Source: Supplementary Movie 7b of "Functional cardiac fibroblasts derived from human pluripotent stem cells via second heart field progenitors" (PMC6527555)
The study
The authors work on making cardiac fibroblasts from human pluripotent stem cells and compare them with fibroblasts from human heart and skin. One test is to grow each fibroblast type together with stem cell-derived heart muscle cells and record electrical activity.

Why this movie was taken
It is one of a set comparing fibroblast types and proportions. This monolayer is 90% heart muscle cells (from the H9-cTnT-GFP human embryonic stem cell line) and 10% primary adult human ventricular cardiac fibroblasts, on Matrigel-coated silicone sheet. It is an optical map, single panel, greyscale: the membrane potential dye FluoVolt reports voltage across the whole monolayer, not single cells. The text uses this movie for unpaced recordings at 37 °C. Methods give 10 s recordings at 200 frames per second on an 80 × 80 pixel camera; this file is 40 × 44 pixels with 1999 frames, many of them repeats, so its playback timing is unsure. No clock or scale bar is seen in the sample frames.

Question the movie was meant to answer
How does the membrane voltage signal behave over time and across the monolayer with this fibroblast type and proportion?

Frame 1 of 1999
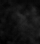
This monolayer is an electrically excitable sheet of stem cell-derived heart muscle cells, with about one cell in ten an adult human ventricular fibroblast. In such cultures, immature myocytes often fire spontaneously, because their weak inward-rectifier potassium current leaves the resting potential unstable and pacemaker and calcium-cycling currents carry it to threshold. Sodium and calcium entry then depolarises the cell, gap junctions pass current to its neighbours, and potassium efflux restores rest. Fibroblasts do not fire action potentials, but in other co-cultures they can couple to myocytes, drawing current from the wavefront or partly depolarising the myocytes, and they also deposit matrix that may separate or support them. With no pacing, the recording tests whether this mixture generates its own rhythm and spreads it as an orderly wave.

FluoVolt brightens as the membrane depolarises, so the low signal across the whole sheet suggests that most cells are near rest, probably between beats. No activation front is evident. The slightly brighter patches through the centre and toward one side could be residual or early depolarisation, but uneven dye loading, cell density or the GFP reporter could also produce them. One frame cannot establish beating, its origin or its direction.

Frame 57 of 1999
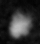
A group of myocytes inside the sheet has fired without pacing, and its action potential is now spreading through coupled neighbours. The sheet stayed near rest until about frame 38. FluoVolt then rose in one off-centre patch by frame 48, and by frame 57 depolarisation filled much of the central sheet, still strongest around the early site. This fits a local pacemaker reaching threshold, although a wave entering from another depth or re-entry cannot yet be excluded.

Spread is lopsided: the front advanced toward the centre and far side, but its edges beside and behind the origin barely moved. Those borders probably conduct slowly, because of poor coupling, cell alignment or a local load from fibroblasts, or they lack excitable cells. The notched front also suggests uneven conduction, but fibroblasts are not identified here.

The faint starting patches mostly dimmed before firing, favouring late repolarisation of an earlier beat over fixed dye or GFP, though baseline drift is possible.

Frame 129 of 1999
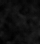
The excitable sheet has completed one action potential and returned to rest. By frame 69 the wave had filled a broad oval; FluoVolt stayed high through frame 81, then fell through frames 93 and 105 to near baseline by 117. This slower decline fits a plateau, when inward calcium current roughly balances outward potassium current, followed by calcium channel inactivation and growing potassium efflux.

Recovery starts beside the early firing site, already dimmer at 81 and nearly at rest by 105, while the far side stays depolarised. Cells that fired first therefore largely recover first. A central streak lingers at 117, probably from longer action potentials, though it is bright throughout, so dye or cell density may contribute.

The oval's mostly steady outline now favours a limit of excitable tissue over the slow-conducting border suggested earlier; the far rim's slight outward creep could be late activation or contraction. No wave re-enters the recovered tissue here, which weakens sustained re-entry.

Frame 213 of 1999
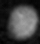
The coupled myocytes have fired a second spontaneous action potential, so this mixture is generating a repeated rhythm. The sheet rested through frame 157; by 171 FluoVolt had risen in an off-centre patch near the oval's rim, with a notched front reaching toward the centre. Both beats apparently start on the same side, favouring a stable pacemaker there, probably cells with an unstable resting potential. The long quiet gap further weakens sustained re-entry. Onsets are about 120 frames apart, or 0.6 s if frames play at 200 per second, though that timing is unsure.

Depolarisation filled most of the oval by 185, and the signal then declined gradually. By 213 the origin side is dimmest, so recovery again follows firing order. The far rim creeps outward while the central streak stays nearly still, favouring late activation over whole-sheet movement, though local contraction remains possible. The streak stays faintly raised through rest, so dye loading, cell density or another fixed background probably adds to its brightness. Its myocytes also stay above half of their own peak for about 51 frames, against about 43 for the sheet as a whole, so longer action potentials there contribute too.

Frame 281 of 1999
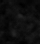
The sheet has finished its second action potential, rested, and may now be starting a third from the same pacemaker region. FluoVolt fell steeply from frame 213 to 236 and reached baseline by 247, consistent with late repolarisation, when calcium channels have closed and potassium efflux dominates. At 224 the origin side had withdrawn furthest while the centre and far side stayed depolarised, so recovery again tracked firing order.

No wave crosses the sheet from 247 to 270, which supports a focal pacemaker over sustained re-entry. At 281 a small patch rises near the rim on the origin side. It is faint, but its place, and its timing about 110 to 120 frames after the second onset, suggest a nascent beat. Those cells have probably depolarised to or near threshold, while their resting neighbours still draw current through gap junctions. Noise remains possible until the patch spreads. The central streak persists at rest, again suggesting dye loading or cell density.

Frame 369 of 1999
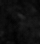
The faint patch at frame 281 was a true beat onset: pacemaker cells on the origin side reached threshold and recruited their coupled neighbours for a third time. By 296, FluoVolt was strongest from that side to the centre, with a notched front and the far side still near rest; by 310 almost the whole oval had depolarised. Three onsets about 120 frames apart, each separated by rest, now support a regular focal pacemaker in this 10% fibroblast mixture.

Repolarisation is slower than the upstroke. The signal eases by 325, then falls to near baseline by 369, with the origin side recovering first. The similar sequence each beat suggests that channels recover fully between beats, with stable coupling and no visible conduction failure.

The central streak is slightly brighter and longer at 369 than before the beat, as expected if its myocytes repolarise late on top of a fixed background, although the difference is near noise.

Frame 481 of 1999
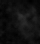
The pacemaker cells on the origin side have driven a fourth action potential through the coupled myocytes, and the sheet is now in its last phase of repolarisation. It rested at frame 388; by 406 FluoVolt had risen only in a patch along the origin-side rim, and by 425 depolarisation filled nearly the whole oval. This onset again comes about 120 frames after the last, so the focal rhythm is holding steady.

The beat reaches most of the oval within about 20 frames of the origin and the last margins about 10 to 15 frames later, whereas each site takes more than 50 frames to recover, as expected if fast inward current propagates the beat and slower calcium and potassium currents end it. The origin-side rim dims first at 444 and has withdrawn by 462; at 481 only a faint signal lingers through the centre and far side.

The central streak faded from 369 to 388, so late repolarisation contributed to its brightness at 369. A fixed background, from dye or cell density, may still add to its signal.

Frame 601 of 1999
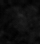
A fifth spontaneous action potential has crossed the coupled myocytes and almost fully repolarised, again without pacing. The sheet rested at frame 501. By 521 only a small patch near the origin-side rim had depolarised, a compact source that favours a focal pacemaker over a wave entering along a broad front. Its FluoVolt signal was still well below the later plateau, probably because only some cells there had fired. The onset again falls roughly 120 frames after the last, so the pacemaker shows no obvious drift.

Depolarisation filled the oval by 541, stayed high at 561, roughly halved by 581 and neared baseline by 601. The origin-side rim dimmed first while the far rim crept slightly outward, repeating the earlier order and suggesting stable coupling without conduction failure.

A thin part of the central streak remains at 501 and 521 after its surroundings have recovered, so dye loading or cell density probably contributes alongside late repolarisation.

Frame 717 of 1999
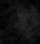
The pacemaker cells have driven a sixth spontaneous action potential, and the coupled myocytes have almost finished repolarising. The sheet was at rest by frame 620. At 640 only a patch along the origin-side rim had depolarised, with a faint extension toward the centre, and by 659 nearly the whole oval had fired. The onset again falls about 120 frames after the last, so neither the source nor its rate has visibly shifted.

At 678 FluoVolt is strongest along part of the far rim while the origin side has begun to dim, as expected if the far cells fired later and are earlier in their plateau. A small dim spot near that rim shifts slightly outward with it late in the plateau, so local contraction probably adds to the rim's creep. The opposite edge does not follow during filling, which argues against whole-sheet movement and leaves late activation as the main cause. The spot may mark poor dye loading or few myocytes; fibroblasts there are only a guess.

The origin side has withdrawn by 698, and only a weak signal remains through the centre and far side at 717, so recovery still follows firing order.

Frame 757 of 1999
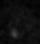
The pacemaker cells on the origin side have just started a seventh spontaneous beat, while the rest of the coupled myocytes remain at rest. The sixth action potential had ended almost everywhere by frame 724, and no wave crosses the sheet through 750, again favouring a focal source over sustained re-entry. By 757 FluoVolt has risen in one compact patch, about 120 frames after the previous onset, so the rhythm is holding.

The patch goes from undetectable to clear within about seven frames, which fits a regenerative upstroke carried by sodium or calcium current. Any slow pacemaker depolarisation before it is probably too small, or confined to too few cells, to rise above the noise. The signal is strongest toward the oval's rim and fades inward, as expected if those cells fired first and are now passing current through gap junctions to resting neighbours.

The last faint signal at the far rim and central streak fades by 750, supporting late repolarisation there.

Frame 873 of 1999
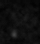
The pacemaker cells have completed a seventh cycle and are starting an eighth beat from the same small group near the origin-side rim. At 873 their FluoVolt signal almost matches the patch at 757, only slightly smaller, with the rest of the sheet at rest. Because both frames catch nearly the same stage, they tighten the cycle to about 116 to 117 frames, close to earlier estimates. Such repeatability in site and timing fits one dominant pacemaker whose membrane currents reset after each beat.

In between, the wave filled most of the oval by 776, but cells along its far and upper margins joined only by 796, when the origin side was already dimming. The margin is therefore reached later, possibly because conduction slows there through sparser myocytes or weaker coupling. FluoVolt had fallen by about a third at 815, lingered faintly in the centre and far side at 834, and was essentially at baseline by 854, so repolarisation again finished before the next firing.

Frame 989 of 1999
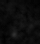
The pacemaker cells have completed an eighth cycle and are probably starting a ninth beat from the same origin-side site. Their FluoVolt patch at 989 is weaker than at 873, which was itself slightly smaller than at 757. Because these views are 116 frames apart, each catches the upstroke a little earlier, so the cycle is probably just over 116 frames. A steady rhythm explains this without any slowing, although noise and repeated frames limit the precision.

In between, most of the coupled myocytes had depolarised by 892, but the far and upper margins filled only by 912, as the origin-side rim was already dimming. That repeat supports a consistently late-activated margin. Repolarisation was well under way by 931 and left only weak signal in the centre and far side at 950. The central streak was among the last to recover but had nearly gone by 970. Its myocytes therefore do repolarise late, while the resting excess seen in earlier beats has faded, so that part was probably a slowly drifting background rather than voltage.

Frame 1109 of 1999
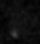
The pacemaker cells have completed the ninth beat, confirming that the weak patch at frame 989 was a real onset, and are now starting a tenth from the same site. Their FluoVolt patch is larger and stronger at 1109 than at 989, so the upstroke has been caught slightly later. With views 116 frames apart it was caught progressively earlier, so the cycle probably lies between 116 and 120 frames. This favours a steady pacemaker over slowing, although repeated frames blur the timing.

The ninth wave again reached the far and upper margins late: they were unfilled at 1009 but depolarised by 1029, as the origin-side rim dimmed. By 1049 the whole sheet was repolarising, with the centre lagging; weak signal remained at 1069 and rest had returned by 1089.

A dim spot inside the far rim, seen in the sixth beat, reappears in the same place at 1029 and 1049, suggesting a fixed local feature such as fewer myocytes or poor dye loading, rather than changing conduction.

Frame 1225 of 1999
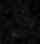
The pacemaker cells have driven a tenth action potential through the coupled myocytes and are probably starting an eleventh at the same site near the origin-side rim. Their FluoVolt patch at 1225 is fainter than at 1109 and close to noise, but its position supports an early upstroke. Frames 989 and 1225 both catch a weak patch, 236 frames and two cycles apart, so the cycle is about 118 frames, narrowing the earlier range.

A site near the edge may help these cells lead: with fewer resting neighbours draining current through gap junctions, they could reach threshold more easily, though intrinsic automaticity may matter more.

The wave filled most of the oval by 1128 and the late far and upper margins by 1148. Recovery again began at the origin side, leaving weak central and far-side signal at 1186 and rest by 1206. Even these last-recovering cells have fired strongly each cycle, so their channels probably regain excitability within the short rest.

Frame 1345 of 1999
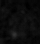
The pacemaker cells have completed an eleventh cycle, confirming that the faint patch at frame 1225 was a real onset, and are starting a twelfth beat from the same site. The patch at 1345 is somewhat stronger than at 1225, so 120 frames is probably slightly more than one cycle. Eleven cycles since the first onset, near frame 48, also average about 118 frames, so the pacemaker shows no lasting rate drift.

At 1245 the front has a notch on its advancing side, where FluoVolt is only partly raised; by 1265 those myocytes have depolarised, apart from the small dim spot nearby. Conduction there is therefore delayed rather than blocked. Sparse myocytes, poor coupling or fibroblasts drawing current could cause this, but the recording cannot separate them.

The origin side is repolarising first at 1285, the centre is among the last at 1305, and the sheet rests by 1325 before firing again.

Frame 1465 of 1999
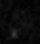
The pacemaker cells have completed a twelfth cycle and are starting a thirteenth beat from the same site near the origin-side rim. Their FluoVolt patch has strengthened from 1225 to 1345 to 1465, as expected if each 120-frame view falls slightly later in a steady cycle of about 118 frames. At 1465 the patch has also lengthened along the origin side, so depolarisation is probably recruiting neighbours unevenly, perhaps along better-coupled or aligned myocytes.

A faint spot in the upper part of the sheet is present at 1345, 1445 and 1465. The wave does not lead from it, as nearby cells are still only partly depolarised at 1365, so fixed dye or background signal is likelier than a second pacemaker.

The upper and far margins again filled late, by 1385, as the origin side began to dim. Centre and far side recovered last, and the sheet was at rest by 1445, with no visible conduction failure.

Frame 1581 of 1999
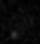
The pacemaker cells have completed a thirteenth cycle and are starting a fourteenth beat from the same origin-side site. Their FluoVolt patch at 1581 is about as strong as at 1465 but rounder, without the earlier lengthening along the origin side. With a cycle of about 118 frames, this view should fall about two frames earlier in the upstroke. The compact patch is therefore probably the initiating group before it recruits neighbours along that side, although noise could alter its shape.

In between, the wave filled most of the oval by 1484 and the upper and far margins by 1504, when the myocytes nearest the origin were already repolarising. The far edge moves outward in that time while the opposite edge does not retreat with it, so late activation fits better than the whole sheet sliding, though local contraction may add to the creep. Weak signal remained at 1542, strongest in the centre, and rest returned by 1562.

The faint upper spot also stands out during the plateau at 1504 and 1523, but by only about the small excess it has at rest. A fixed background there is therefore likelier than stronger firing or a second pacemaker.

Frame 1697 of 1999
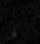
The pacemaker cells have completed a fourteenth cycle and are probably starting a fifteenth beat from the same origin-side site. Their FluoVolt patch at 1697 is weaker than at 1581, as expected if this view, 116 frames later, falls slightly earlier in a steady cycle of about 118 frames.

In between, the wave filled most of the oval by 1600 and the upper and far margins by 1620. At 1620 nearly every excitable region is depolarised at once, including most of the origin side. The action potential therefore outlasts conduction across the sheet, leaving the front little recovered tissue to re-enter, which helps explain why each beat ends. By 1639 FluoVolt has fallen broadly, furthest at the origin side, and rest returns by 1678.

A faint streak just outside the origin-side rim persists from 1658 through rest to 1697, so it is probably dye or background signal rather than a second source.

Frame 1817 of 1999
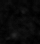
The pacemaker cells have completed a fifteenth cycle, confirming that the weak patch at frame 1697 was a real onset, and are probably starting a sixteenth beat from the same site. Their FluoVolt patch at 1817 matches that at 1697 in strength and area, so this cycle lasted about 120 frames, at the long end of the usual beat-to-beat range. Fifteen cycles since the first onset average about 118 frames, so the rhythm shows no lasting drift.

At 1717 the far-side front has a notch just beyond the dim spot seen inside the depolarised oval at 1737 and 1757. The dim-spot cells are already near their own, slightly lower, peak at 1717, as expected for their distance from the origin, so few myocytes or poor dye loading probably explain the spot. The myocytes in the notch are only about half risen but reach full strength by 1737. Conduction is therefore delayed there, and the wave passes the dim spot without failing.

Recovery again starts at the origin side, and rest returns by 1797.

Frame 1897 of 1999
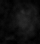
The faint patch at frame 1817 was a true sixteenth onset: the pacemaker cells have fired, and the coupled myocytes have almost finished repolarising. By 1830 FluoVolt is strongest at the origin and fades along a front toward the centre, which lags on one flank. That lag lies nearer the origin than the dim spot seen at 1844, and those cells have depolarised fully by then, so conduction is locally delayed on that flank too.

The far rim peaks at 1844 and the upper and far margins finish filling by 1857, yet by 1884 the centre is brighter than the later-firing far rim. The difference holds after allowing for signal strength: central myocytes are still at a little over half of their own peak, against just over a third on the far side. Recovery therefore does not simply follow firing order: central myocytes have longer action potentials, staying above half-peak for about 56 frames against 44 on the far side, perhaps through less outward potassium current. At 1897 only weak central and far-side signal remains, with no re-entry.

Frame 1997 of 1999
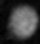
The pacemaker cells have fired a seventeenth time, and the recording ends with the coupled myocytes still repolarising. After rest at frame 1930, FluoVolt rose in the origin-side patch by 1947 and most of the oval had fired by 1964. The upper and far margins filled by 1980, as the origin side dimmed. By 1997 the signal has fallen broadly, most near the origin.

This onset keeps the cycle near 118 frames, or about 100 beats per minute if frames play at 200 per second. Across the movie, one dominant source drives regular waves, without visible conduction failure or sustained re-entry. The 10% adult fibroblasts therefore do not prevent organised conduction here, but their effect on rate or speed needs the other mixtures for comparison.

A central spot is already among the brightest at 1964 and remains so at 1997, so strong local signal adds to its brightness. The centre has also lost less of its own peak than the far side by 1997, even though it fired first, so slower repolarisation there remains the better explanation for its lingering signal.

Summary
This co-culture behaves as one electrically coupled tissue driven by its own pacemaker. A small group of myocytes near one rim reached threshold without pacing, and depolarisation then spread through neighbours, presumably by gap junctions. FluoVolt shows 17 onsets, from about frame 48 to frame 1947, spaced about 118 frames apart with a beat-to-beat spread of only one to two frames (roughly 0.6 s, or 100 beats per minute, if playback is 200 frames per second). The faint signal at frame 1 fits the end of an unseen earlier beat, because it falls where that rhythm predicts late repolarisation.

In each beat, most of the excitable oval fired within about 20 frames of the origin, and the upper and far margins about 10 to 15 frames later. Each site then took more than 50 frames to recover, consistent with calcium entry prolonging depolarisation before potassium efflux restores rest, although the currents were not measured. The origin side recovered first, and the centre recovered late in every complete beat. The sheet then rested before firing again. The last beat is cut off during repolarisation at frame 1997.

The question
With 10% adult ventricular fibroblasts, the monolayer produces regular, spontaneous, focal waves that cross the whole excitable oval. The kymograph's 17 evenly spaced bands show the rhythm. Frames 873 and 1465 show the same source, while 1009–1029 and 1964–1980 show spread to the late margins. No conduction failure or sustained re-entry is visible.

For this mixture, the movie answers the question clearly in pattern but only partly in quantity. Repeated frames and uncertain playback limit rate and action potential duration, and the absent scale prevents a conduction speed. It cannot by itself show what the fibroblasts contribute, because they are not identified. Two companion movies of the same file length give context. The 100% myocyte sheet (Movie 6) also fires regular whole-sheet beats, but about every 233 frames and with roughly twice the action potential duration. With 50% adult fibroblasts (Movie 8b), only scattered patches flicker out of step. Each is a single recording, so these differences cannot be assigned to fibroblasts alone. In rodent myocytes, a low density of coupled non-excitable cells left conduction velocity nearly stable, while higher densities slowed it (PMC7113375), which fits organised waves at 10%.

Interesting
1. One rim site leads every observed beat. Its myocytes may have stronger automaticity, or fewer neighbours draining their current. The fixed site is highly certain; the cause is not. Rat myocyte monolayers on silicone tended to have more than one initiation site in 30 s recordings (PMC4452796), so a longer movie might show the site change. Staining for HCN4 and connexin 43, ivabradine, or local ablation could separate the causes.

2. The centre repolarises late although it fires before the far side (frame 1884). Relative to its own peak, it stays depolarised for about 56 frames in every complete beat, against about 43 on the far side and 46 near the origin, so uneven dye brightness does not explain it. That pattern is well supported; its cause is open. Late-firing tissue can have shorter action potentials through current shared between cells (PMC3792354), but the early-firing origin is also short, so regional differences in potassium or calcium current, or contraction distorting signals near the rim, may contribute. Pacing from the opposite side, potassium channel block and a contraction blocker would test this.

3. The oval's margins fill late, and its front has a notch (frames 1245, 1830), while a dim spot recurs inside the far rim (frames 659, 1029, 1737). The notched regions fire late but at full strength, so they conduct slowly, perhaps through sparse myocytes, weak coupling or fibroblast clusters. The dim spot fires on time with a slightly smaller signal, so few myocytes or poor dye loading are likelier there. Slight contraction probably adds to the outward creep of the far rim. Late filling is well supported, its cause a guess. Staining the mapped sheet for cTnT, vimentin and connexin 43, with activation maps under pacing, would test it.

